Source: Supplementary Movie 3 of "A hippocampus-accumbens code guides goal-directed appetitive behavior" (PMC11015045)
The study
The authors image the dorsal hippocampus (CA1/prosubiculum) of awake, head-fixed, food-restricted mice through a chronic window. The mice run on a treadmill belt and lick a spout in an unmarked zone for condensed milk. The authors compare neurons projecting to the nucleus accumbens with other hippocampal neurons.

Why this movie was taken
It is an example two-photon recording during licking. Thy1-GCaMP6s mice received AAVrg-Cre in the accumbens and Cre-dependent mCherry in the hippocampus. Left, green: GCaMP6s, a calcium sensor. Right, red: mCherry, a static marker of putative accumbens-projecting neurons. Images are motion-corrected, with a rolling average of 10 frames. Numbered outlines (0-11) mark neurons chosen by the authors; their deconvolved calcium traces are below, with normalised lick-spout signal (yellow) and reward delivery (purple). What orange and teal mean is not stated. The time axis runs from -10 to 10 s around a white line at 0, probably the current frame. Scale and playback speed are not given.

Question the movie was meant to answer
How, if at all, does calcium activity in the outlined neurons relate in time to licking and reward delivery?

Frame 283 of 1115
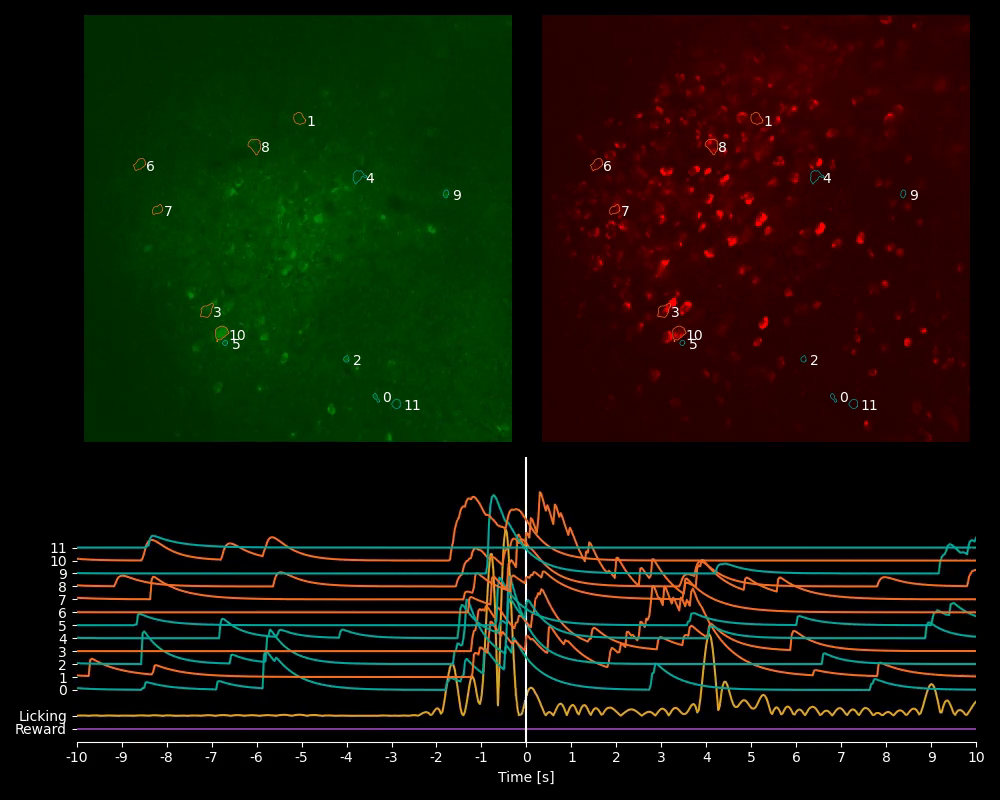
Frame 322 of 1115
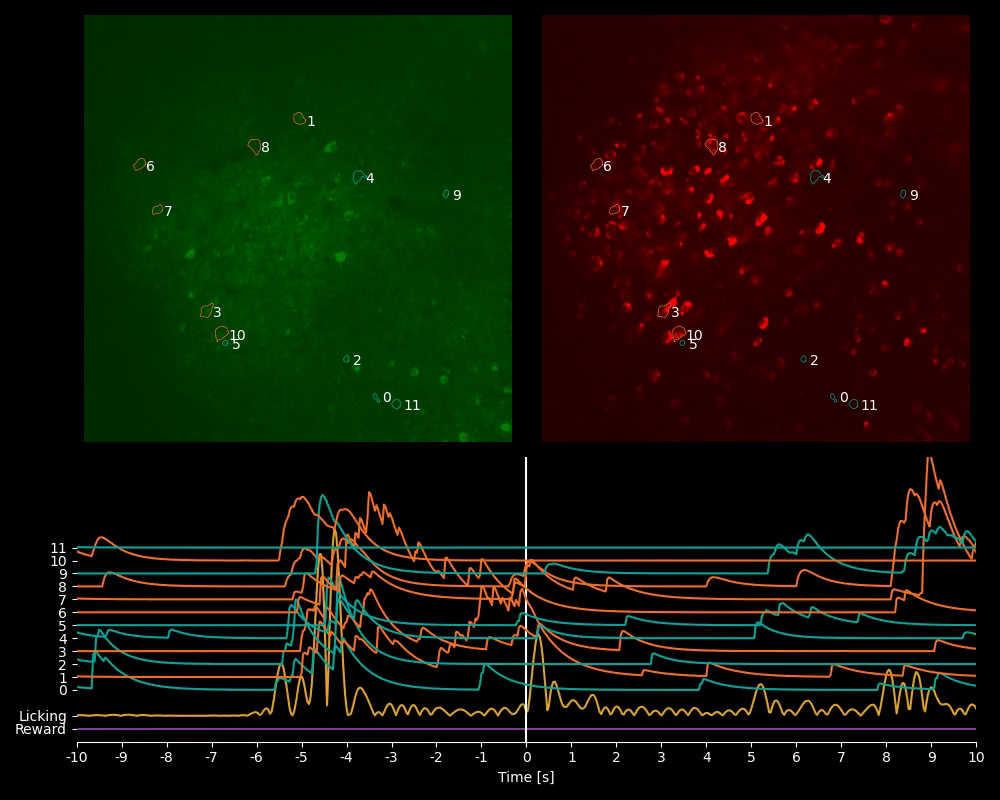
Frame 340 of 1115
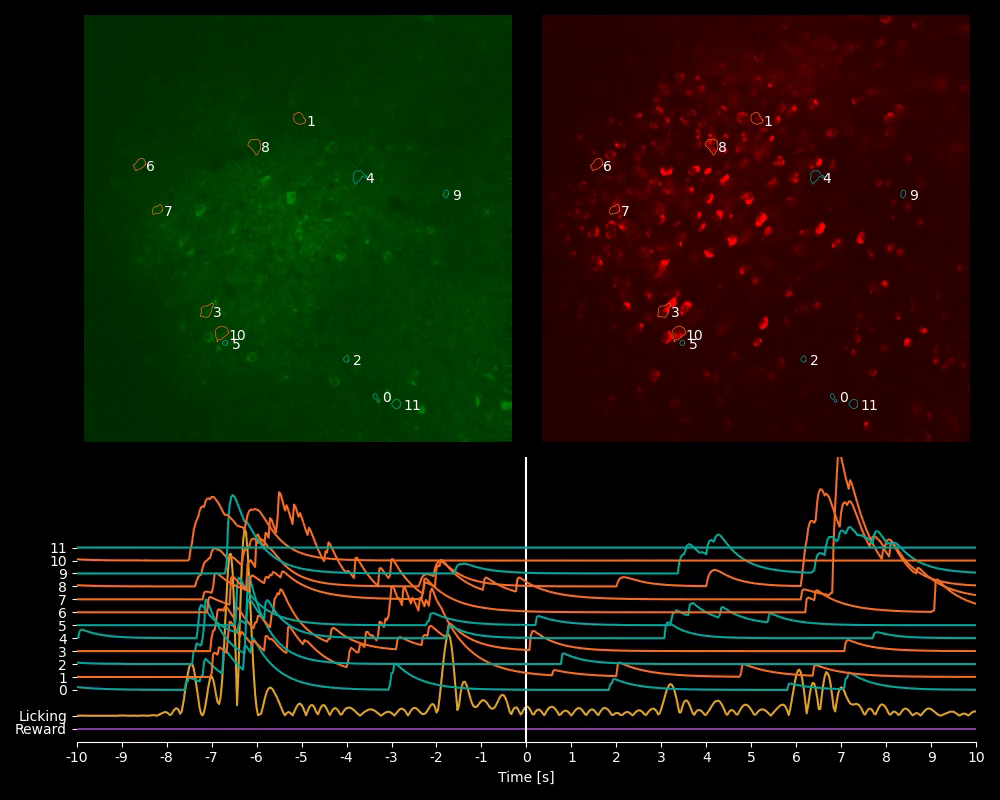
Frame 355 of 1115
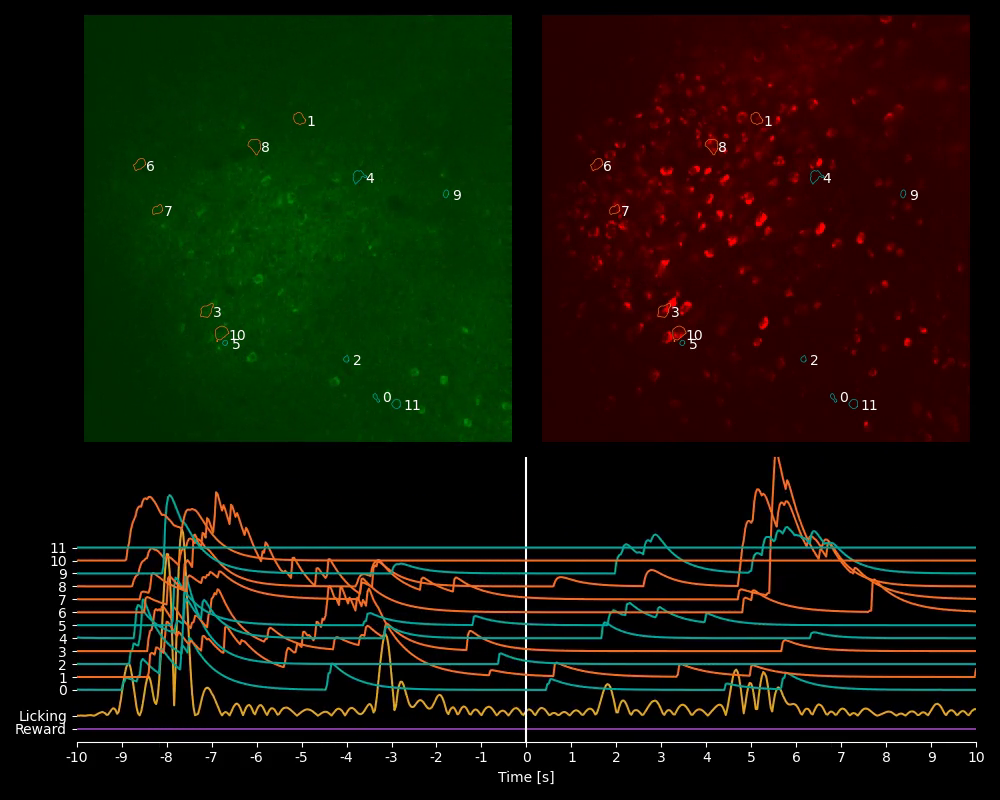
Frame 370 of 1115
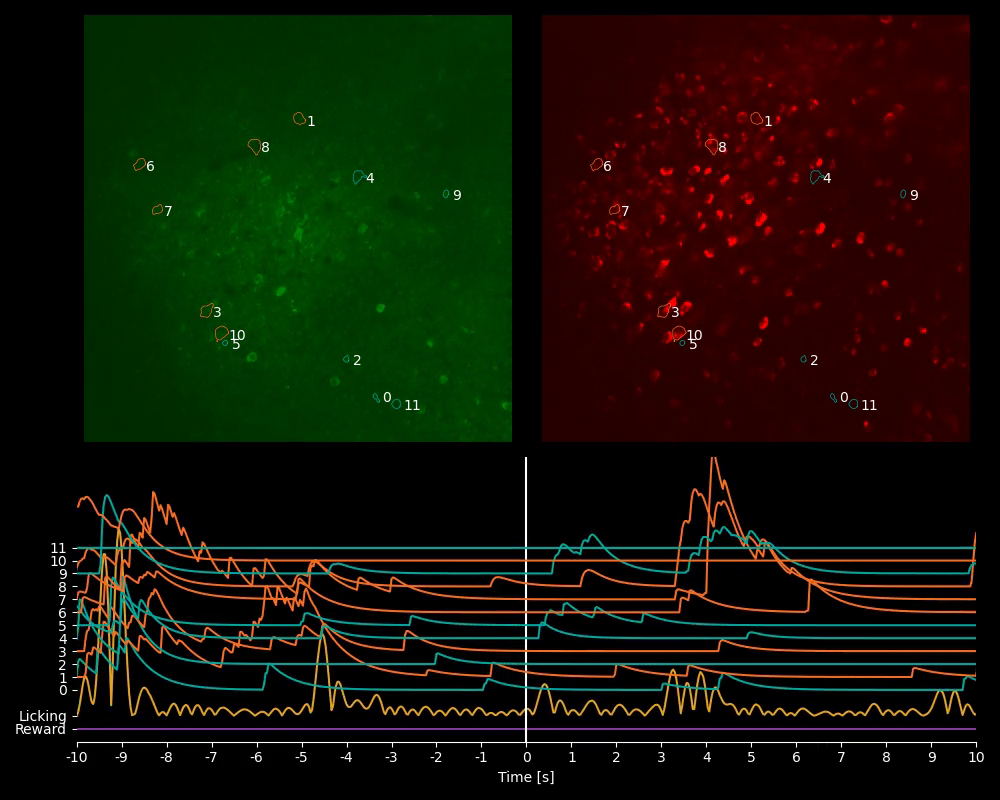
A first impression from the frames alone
A population sequence of about 15 s recurs more than a minute later, with uneven stretching of its intervals. The same order appears twice: a broad burst led by neuron 10, persistent firing of 6 and 1, a joint event in the marked cells, a surge of 7, 8 and 9, then a lone jump in 6. Read from the traces, the intervals are about 5.1, 8.5 and 2.9 s in the first pass and about 4.5, 6 and 3.8 s in the second. Two intervals shorten and one lengthens, so neither a fixed clock nor uniform speeding fits. Place cells tile belts in known work, so uneven running speed is the simplest guess. The notes report the recurrence and field-wide pattern matches but not this uneven warp.

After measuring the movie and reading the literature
Repeated neural sequence follows position on the belt
The same stretch of mouse hippocampal activity appears twice about a minute apart with uneven timing, most simply because the mouse crosses the same stretch of treadmill belt twice at different speeds, as the position trace in the paper's own figure shows.

The first reader saw one order of hippocampal activity appear twice, more than a minute apart, with its gaps stretched unevenly. That is correct. Of 303 automatically detected cell-like spots, 101 were active in both passes and 69 of those peaked within 24 cm of the same belt position, against at most 38 in 2,000 shuffles; 32 did not. Time warping scores 0.467, and reversed or shuffled data never exceed 0.19. The gaps between four marker events are 5.5, 8.1 and 3.0 s, then 4.5, 6.0 and 3.9 s. The late lengthening survives about 98% of cell bootstraps, but there are only two laps. Drift and repeated frames are not the cause.

The reader guessed that uneven running explains the warp but had no position record. The paper has one: Fig. 6a shows the same recording, and 10 of 10 lick onsets and the one reward coincide with the movie. Both passes begin from rest at about 107 cm on a 360 cm belt, and 4 of 4 markers fall within 10 cm of the same place. The reader's refuting test, belt position differing at matching phases, was run from the figure and did not refute. In the second lap the mouse crossed the middle of the belt faster, then slowed before the reward zone, in the direction needed.

The fit is not exact. Uniform speeding is nearly as good on average (0.473 against 0.480) and ties spot by spot (40 of 69 favour position). Position wins clearly, 57 of 60 held-out splits, only with a small fitted offset; without it, 34 of 60. All 12 non-zero errors in bin matching lean one way, and position mispredicts the last two gaps by about two seconds. Reading a small figure by eye could do this, and so could licking, which starts with the surge in both laps. So the reader's claim that uniform speeding fails is only partly supported. Belt cues and distance run cannot be separated.

The navigation movie shows a similar recurrence, well above its shuffles, but without position. Fig. 3c already shows sequences across laps of unequal length; belt-bound sequences and landmark-tied cells are established, and time and distance coding have been separated properly elsewhere. What is left as new is only the alignment of these two laps. A shared pattern nearly two seconds before visible movement also occurs in immobility and is a weak lead. This is a sound observation with an ordinary explanation.

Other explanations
1. Uniformly faster internal sequence: the closest rival (0.473 v 0.480; spot counts tie). Against it: unequal segment slopes in 98% of bootstraps, worse held-out fit than offset position, and 4 of 4 markers sharing belt coordinates. About 0.05.
2. Fixed clock: loses 60 of 60 held-out splits to offset position; median peak-time error 0.60 s v 0.32-0.33 s. About 0.01.
3. Lick response alone: the surge starts with a lick bout in both passes (40.1, 103.6 s), so lick and place are confounded there. But the joint event has a large lick deflection only in pass 1, and the 37.2 s lick lacks a surge of 7 and 8, though neuron 9 does rise then. As sole cause about 0.03; as modulator plausible. No regression on licking was run: lick onsets at matched positions are too few.
4. Splice, motion or chance: controls fail to reproduce it. Below 0.01.
5. Distance run since start rather than place: not separable here, counted inside the best explanation.

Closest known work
Nearest: PMC11015045 (source, opened): same belt and cells, sequences over laps of unequal length, this recording's position plotted. Left over: only the numerical alignment of these two laps.
PMC5557927 (opened): self-moved tactile belt; retrosplenial place cells fire in repeated sequences in movement and not stillness, resembling CA1 in the same task, with population-vector correlations by position. Mainly another region, many laps.
PMC10712950 (opened): treadmill speed varied in rats to separate time from distance cells; the proper test of clock against distance, which two free laps cannot give.
PMC5321734 (opened): CA1/CA3 cells tied to landmarks on a self-moved belt; silicon probes.
PMC12229891 (not opened, abstract opening only): space- and goal-referenced CA1 place cells on a treadmill.

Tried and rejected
Constant lag, reversal, cell shuffles and circular shifts were rejected. Uniform scaling was weakened, not excluded. Splices and drift rejected. Lick alone disfavoured from a handful of bouts. A position offset scan peaks at -6 cm and is flat from about -10 to 0 cm, so the bias cannot be assigned to lick or to digitisation. Scroll-rate measurement of the navigation movie failed, so no time scale is claimed for it.

